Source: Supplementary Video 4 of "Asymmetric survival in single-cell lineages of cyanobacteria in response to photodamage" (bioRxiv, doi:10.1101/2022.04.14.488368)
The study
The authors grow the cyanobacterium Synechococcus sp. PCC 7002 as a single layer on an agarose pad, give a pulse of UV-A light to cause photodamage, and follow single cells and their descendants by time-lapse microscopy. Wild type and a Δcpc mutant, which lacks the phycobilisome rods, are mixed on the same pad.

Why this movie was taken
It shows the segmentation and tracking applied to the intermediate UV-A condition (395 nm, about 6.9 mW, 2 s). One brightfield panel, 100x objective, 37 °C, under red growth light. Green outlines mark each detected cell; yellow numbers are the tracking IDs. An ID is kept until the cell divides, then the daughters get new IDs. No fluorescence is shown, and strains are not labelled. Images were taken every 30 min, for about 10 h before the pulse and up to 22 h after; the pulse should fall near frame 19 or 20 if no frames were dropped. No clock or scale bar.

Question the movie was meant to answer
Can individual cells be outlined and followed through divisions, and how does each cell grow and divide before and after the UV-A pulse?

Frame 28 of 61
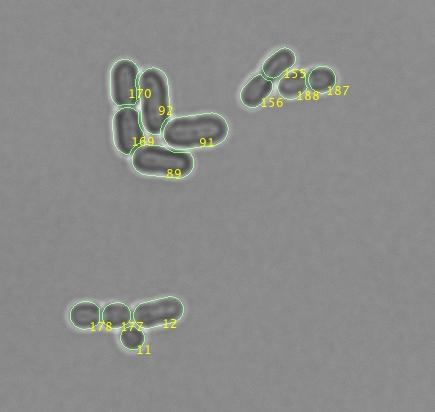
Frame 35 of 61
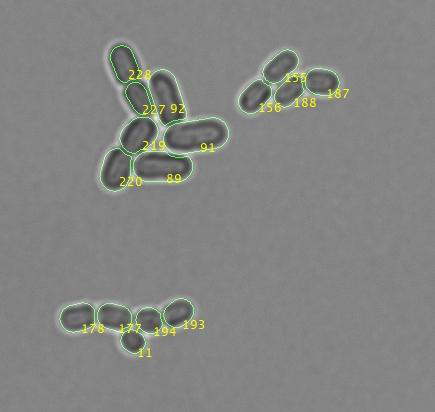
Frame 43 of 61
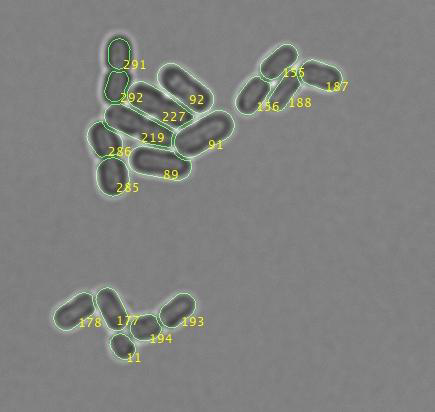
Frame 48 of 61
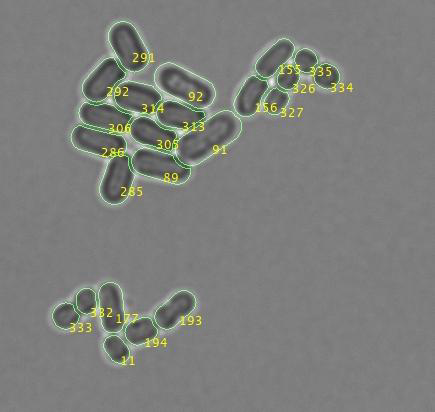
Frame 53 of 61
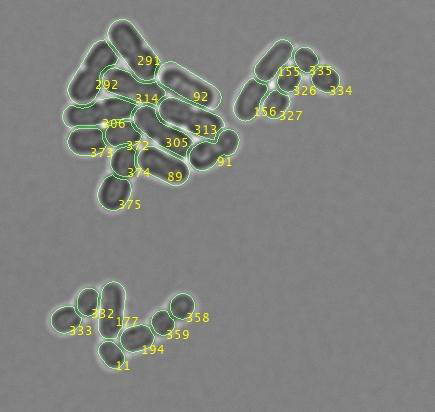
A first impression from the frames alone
Arrested cells fail one at a time, hours apart, each after a late lengthening. Seen: cells 92, 91 and 89 hold nearly constant length for hours, then lengthen slightly (about 7%, 10–15% and 5% in the notes). Each then shortens by roughly a sixth to a fifth within about one 30 min interval, by frames 34, 49 and 53. A shared 2 s pulse thus gives death at about 7, 15 and 17 h. The late lengthening looks like recovery but precedes collapse in all three. Inference: it may be osmotic or turgor swelling through a weakening wall, or a failed restart of growth. The spread in timing suggests slow accumulation of secondary damage, perhaps from light the cells keep absorbing, rather than direct killing.

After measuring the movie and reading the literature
Light-damaged cells collapse one by one, hours late
Cyanobacteria stopped by one short UV-A pulse keep nearly constant length for hours, then each shortens by about a tenth to a quarter from its peak (18 of 18 measured), within about half an hour of its chlorophyll glow peaking in 13 of the 18.

What cannot be settled here: no dye, osmotic, regrowth or light test exists in these movies, so death and membrane failure are inferences, and so is any cause of the delay.

What is seen is a late, abrupt shortening. Three wild-type cells that stop growing after a 2 s UV-A pulse hold nearly constant length for hours. I remeasured them in Supplementary Video 3, which shows the same cells without drawn outlines and with fluorescence; the outlines of Video 4 are unreliable. Length falls from 39.8 to 33.0 pixels between frames 33 and 34 in cell 92, 38.2 to 33.0 between 48 and 49 in cell 91, and 36.8 to 29.8 between 52 and 53 in cell 89: about 7, 14.5 and 16.5 h after the pulse. Neighbours at frames 33-34 do not change.

The same happens in 18 of 18 arrested cells measured: these three, 8 of 8 in a second colony, and 7 of 7 in the high-dose movie. They fall 11-25% from peak. Aligned on chlorophyll, all 18 end below baseline (p=8e-6); the same cells at other cells' times do not. The fall is a step of 9% or more in one interval in 11 of 18. In six sampled low-dose frames, by eye, cells grow and none collapses.

The drop falls within one frame of the end of the chlorophyll peak in 13 of 18. Four exceptions have saturated chlorophyll; one, w1, collapses slowly five frames later. Another cell, d3, keeps its chlorophyll for hours after the step. Phycobilisome signal stays high, so the cells do not empty.

The late lengthening is weak. It is not significant over all 18 (13 positive, p=0.21) and reaches about 5% only after leaving out five cells, a choice made afterwards. Cell 91 lengthens 3-6%, not 10-15%. Width rises in only 8 of 18, so turgor swelling is not supported.

The paper plots part of this: Fig 3b shows the colony and Fig 3e staggered chlorophyll peaks. Its text says only that cells stopped growing. Fig 2j has a small unremarked bump, and data cleaning removed traces with large length changes. Shrinkage at death is known in yeast, so this is a new case of a known kind; the link to the chlorophyll peak is what is left as new. Imaging each minute with a membrane dye, with and without the repeated 555 nm exposure (18.2 mW), would test the cause.

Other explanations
1. Outline or tracking artefact: about 2%. The outlines do fail, but the steps are in outline-free brightfield.
2. Cells tilting or refocusing instead of shrinking: about 15%. Some Video 2 cells were tilted and later settled flat, and w4's large width fall (about 24 points) may be this. Against: flat, focused cells (91, c7, d1) also step, and width falls in 17 of 18.
3. Failed restart of growth as the cause of the lengthening: about 30%. Length without width fits growth better than swelling; the small size and lack of any division fit it less well. The lengthening may also be partly noise.
4. Shrinkage as a late change in a cell already dead: about 25%. Hours of little change, then a step, suggest a late event, but metabolism was not measured.
On timing, compatible with any of these: cumulative damage from repeated imaging light (18.2 mW at 555 nm each time point, exposure not given) or from growth light. Not testable here. Growing descendants of sister cell 90 had the same light and survived.

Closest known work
Nearest for the cells: the source preprint 10.1101/2022.04.14.488368 (opened): same cells, chlorophyll surge then loss, no size change reported.
Nearest for the event: PMC8689514 (passages opened): yeast shrink 25-28% at death, in step with propidium iodide entry, at unsynchronised times. Same: step shrinkage at individual times. Differs: yeast, no light, no pigment readout, and death shown by dye, which is missing here.
PMC3869158 (passages opened): E. coli after hypo-osmotic shock; some leak small protein yet stay phase dark, others become ghosts. Differs: seconds or less, no hours-long delay.
PMC3247844 (abstract only): chlorophyll and green autofluorescence as a viability test in Synechocystis; no shrinkage time course in the abstract.
PMC13628624 (abstract only): single-cell permeabilisation timing in photodynamic treatment of other bacteria, with late responders.
The source's reference 18 (same lab, mechanical photodamage) was not found in the search and not opened.
Left as new: the shortening itself in these cells and its match in time with the chlorophyll peak (13 of 18).

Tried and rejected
Measuring from Video 4 outlines: rejected. First capsule fit gave no output. Lengthening aligned on chlorophyll over all 18 cells: not significant. Turgor swelling: dropped, because width does not rise with length. Higher dose simply hastens collapse: not supported; four high-dose wild-type cells collapse after 92 and before 91 and 89. Sister synchrony: c7/c8 and c1/c2, still touching after a division near the pulse, collapse within about one frame of each other, while sisters 92/91 differ by 15 frames; joined compartments may explain it and the numbers are too small to claim. Growth light as the driver: no test possible.

